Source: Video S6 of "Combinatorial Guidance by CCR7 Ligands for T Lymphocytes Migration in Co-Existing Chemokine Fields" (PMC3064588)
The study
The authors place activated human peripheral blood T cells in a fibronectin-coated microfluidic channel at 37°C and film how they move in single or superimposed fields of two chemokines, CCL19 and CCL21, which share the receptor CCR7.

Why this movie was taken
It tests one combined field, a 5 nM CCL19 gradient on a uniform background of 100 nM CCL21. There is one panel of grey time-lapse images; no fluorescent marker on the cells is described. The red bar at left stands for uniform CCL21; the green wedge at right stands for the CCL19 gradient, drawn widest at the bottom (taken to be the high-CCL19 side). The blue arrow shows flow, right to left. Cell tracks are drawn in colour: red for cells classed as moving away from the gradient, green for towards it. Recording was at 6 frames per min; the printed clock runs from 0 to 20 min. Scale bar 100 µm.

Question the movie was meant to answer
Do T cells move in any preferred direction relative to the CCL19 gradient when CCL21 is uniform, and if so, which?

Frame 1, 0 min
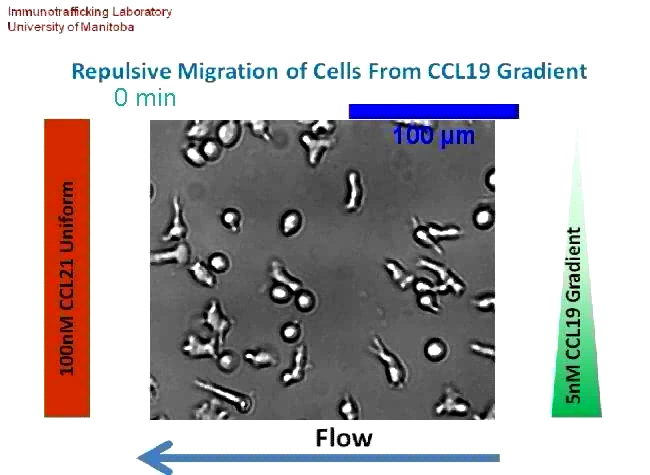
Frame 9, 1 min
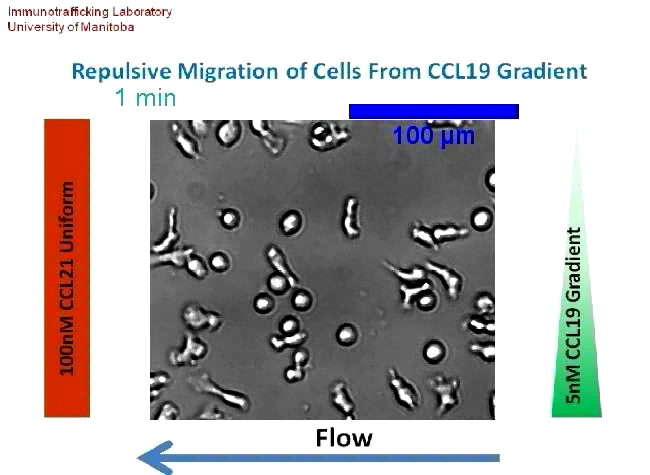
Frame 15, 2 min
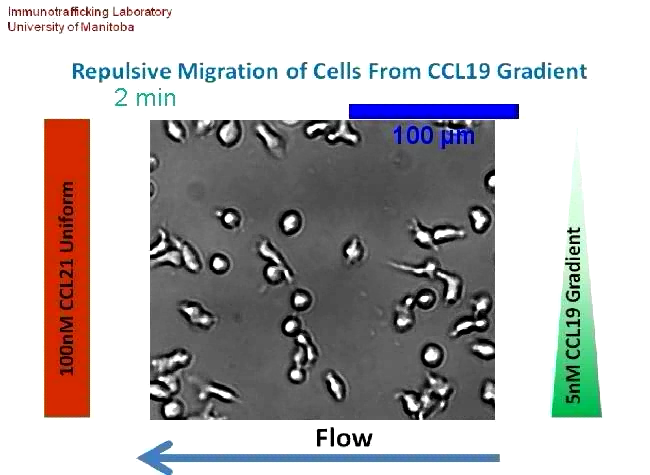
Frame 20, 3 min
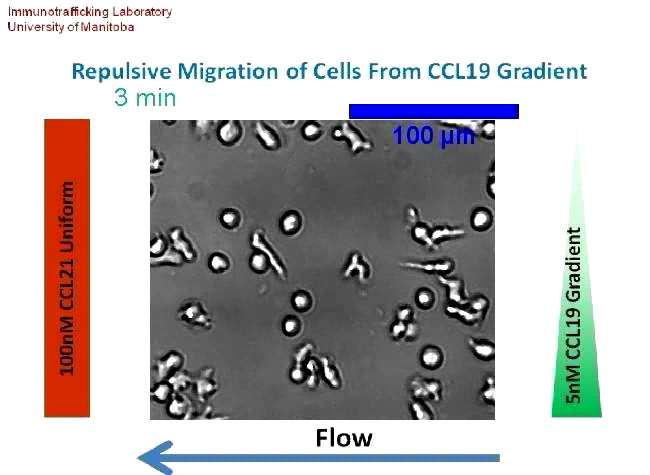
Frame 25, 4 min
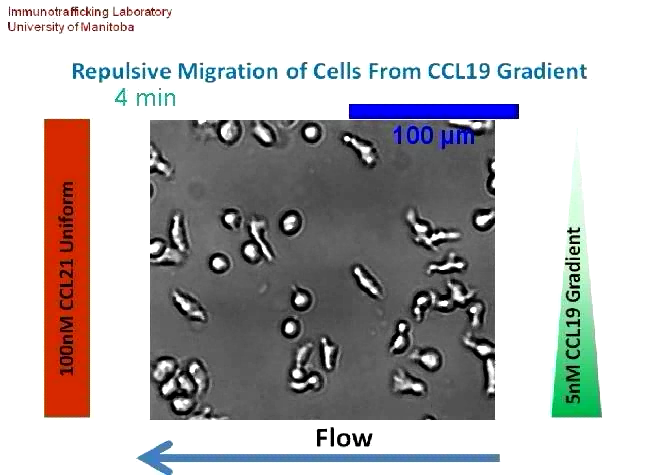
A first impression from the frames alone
The clearest early CCL19-directed crawler seems to have no path in the final overlay. Seen: in about the first 4 min this cell crawls roughly 50 µm toward high CCL19, and by about 7 min it is gone. In the final overlay the upper part of its route looks empty, with no towards-class path there. Inference: the overlay probably includes only selected cells, perhaps those tracked for long enough. If detached cells are dropped, and cells heading toward CCL19 happen to detach more, the ratio of away to toward paths would be inflated by survivorship. It may also be only one omission under a neutral rule.

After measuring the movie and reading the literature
A crawler heading toward CCL19 goes undrawn
One T cell crawled about 65 micrometres toward the CCL19 side before washing off and is missing from the movie's drawn paths, but other cells that stayed are missing too, and four wash-offs with mixed headings give no evidence that losing cells created the reported bias.

What did not hold up comes first. Whether loss depends on heading cannot be tested here: there are 4 clean losses. Whether the drawn cells are a biased sample was tested, and the answer changes with segmentation.

The observation itself is confirmed for 1 of 1 cell. An isolated elongated T cell crawls about 54 µm toward the high-CCL19 side in four minutes, pauses and rounds, re-polarises, reaches 63-67 µm by frame 41 and is gone in frame 42. The drawing is well registered: 19 of 31 moving tracks follow a line for at least 72% of their arc. This cell's upper route lies 6-12 µm from any line, and the lines near its ends fit other cells.

Its disappearance looks like a local wash-off. Three of the four losses happen in the same ten seconds in one small area, two after shifting downstream (the cause is inferred). The four cells were one moving toward CCL19, two moving away or upward, and one static. Among tracked movers, 1 of 10 toward and 1 of 21 away were lost, which is too few to compare. Leaving the lost movers out changes the index from -0.206 to -0.254.

Loss is not needed to explain the omission. A second cell that moved 59 µm toward CCL19 and stayed attached is also undrawn, and undrawn movers occur in 4 of 4 other movies. The paper says that cells were selected and tracked by hand, and it labels its plotted tracks selected. Why this cell was left out is untested.

Does selection exaggerate the bias? In one segmentation the drawn-like tracks split 5 toward to 16 away and the others 5 to 5, p = 0.045; counts alone give p = 0.22. In a second segmentation the same threshold gives p = 0.42, although higher thresholds give 0.009 and 0.019. A distance-only test shows no difference, nor does S7. In S1 the 2 undrawn segments both move against the gradient (p about 0.02, n = 2).

All movers together lean away: 10 toward and 21 away, -0.206 [-0.405, 0.011], or 11 and 21, -0.217 [-0.384, -0.028]. The pipeline gives +0.24 [-0.004, 0.44] in the CCL21 chemotaxis movie, so the positive control has the right sign but also touches zero. S7 gives +0.09 and S5 -0.03, both spanning zero. S3, called random by the paper, gives +0.087 [0.000, 0.170].

Fig 5D covers about 800 µm, so the published statistics are not this drawing. This is a small sampling caveat of a known kind (PMC4431811).

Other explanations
(1) Heading-dependent detachment inflates the away bias (about 0.05). The test needed is loss rate by prior heading; with 4 losses (1 toward, 2 away or upward, 1 static) it has no power. For: among tracked movers 1 of 10 toward and 1 of 21 away were lost, and the largest toward track is one of them. Against: the index is -0.206 with lost movers and -0.254 without, so dropping them changes it little.
(2) Selection of any kind makes the overlay look more repulsive (about 0.2). The test did not hold up. First segmentation, match threshold 0.5: drawn-like tracks 5 toward, 16 away, index -0.37; poorly matched 5 and 5, +0.09; p = 0.045, counts alone p = 0.22. Second segmentation, same threshold: 8 and 15, -0.26, against 3 and 6, -0.09, p = 0.42; p = 0.38, 0.37, 0.42, 0.009, 0.019 at thresholds 0.3-0.7. Distance-only test: -0.236 off-overlay, -0.214 on. S7 shows no difference, p = 0.50-0.96.
(3) The path is drawn but misregistered (below 0.03): registration is within about 4 px and no line has this shape.
(4) A film gap at frames 41-42 (below 0.05): surrounding cells are continuous.

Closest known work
PMC3064588 (opened; source): states manual selection and labels its plotted tracks as selected. Left as new: only that one specified toward crawler, and one retained toward crawler, are absent from this overlay.
PMC4431811 (opened passages): nearest outside paper; lymphocyte motility analysis that filters short and non-motile tracks and notes that slow cells are over-sampled while fast ones leave the field. Same class of sampling problem; differs in being in vivo and about speed and turning, not direction under flow.
PMC3118187 (opened passages): chemotaxis slide with the same ImageJ Manual Tracking plug-in; no lost-cell rule in the passages read.
PMC8033042 (opened passages): human T cells respond mainly chemokinetically in a CCL19 gradient; cites the source; does not treat track selection in the passages read.

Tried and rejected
Distance-only coverage: insensitive, since 62-69% of the panel lies within 8-10 px of a line, and it fails to list this cell or track 62. Six hand-picked undrawn tracks gave p = 0.014; rejected because two equally poor matches moving away (74, 42) were left out. Claiming selection bias from one segmentation: withdrawn after a check. The second segmentation breaks this cell's track (its lost segment spans only +34 µm), so it does not test the cell itself. Nearest-neighbour links swap in clumps; segments are not cells. A check returned nothing and was replaced by checks.

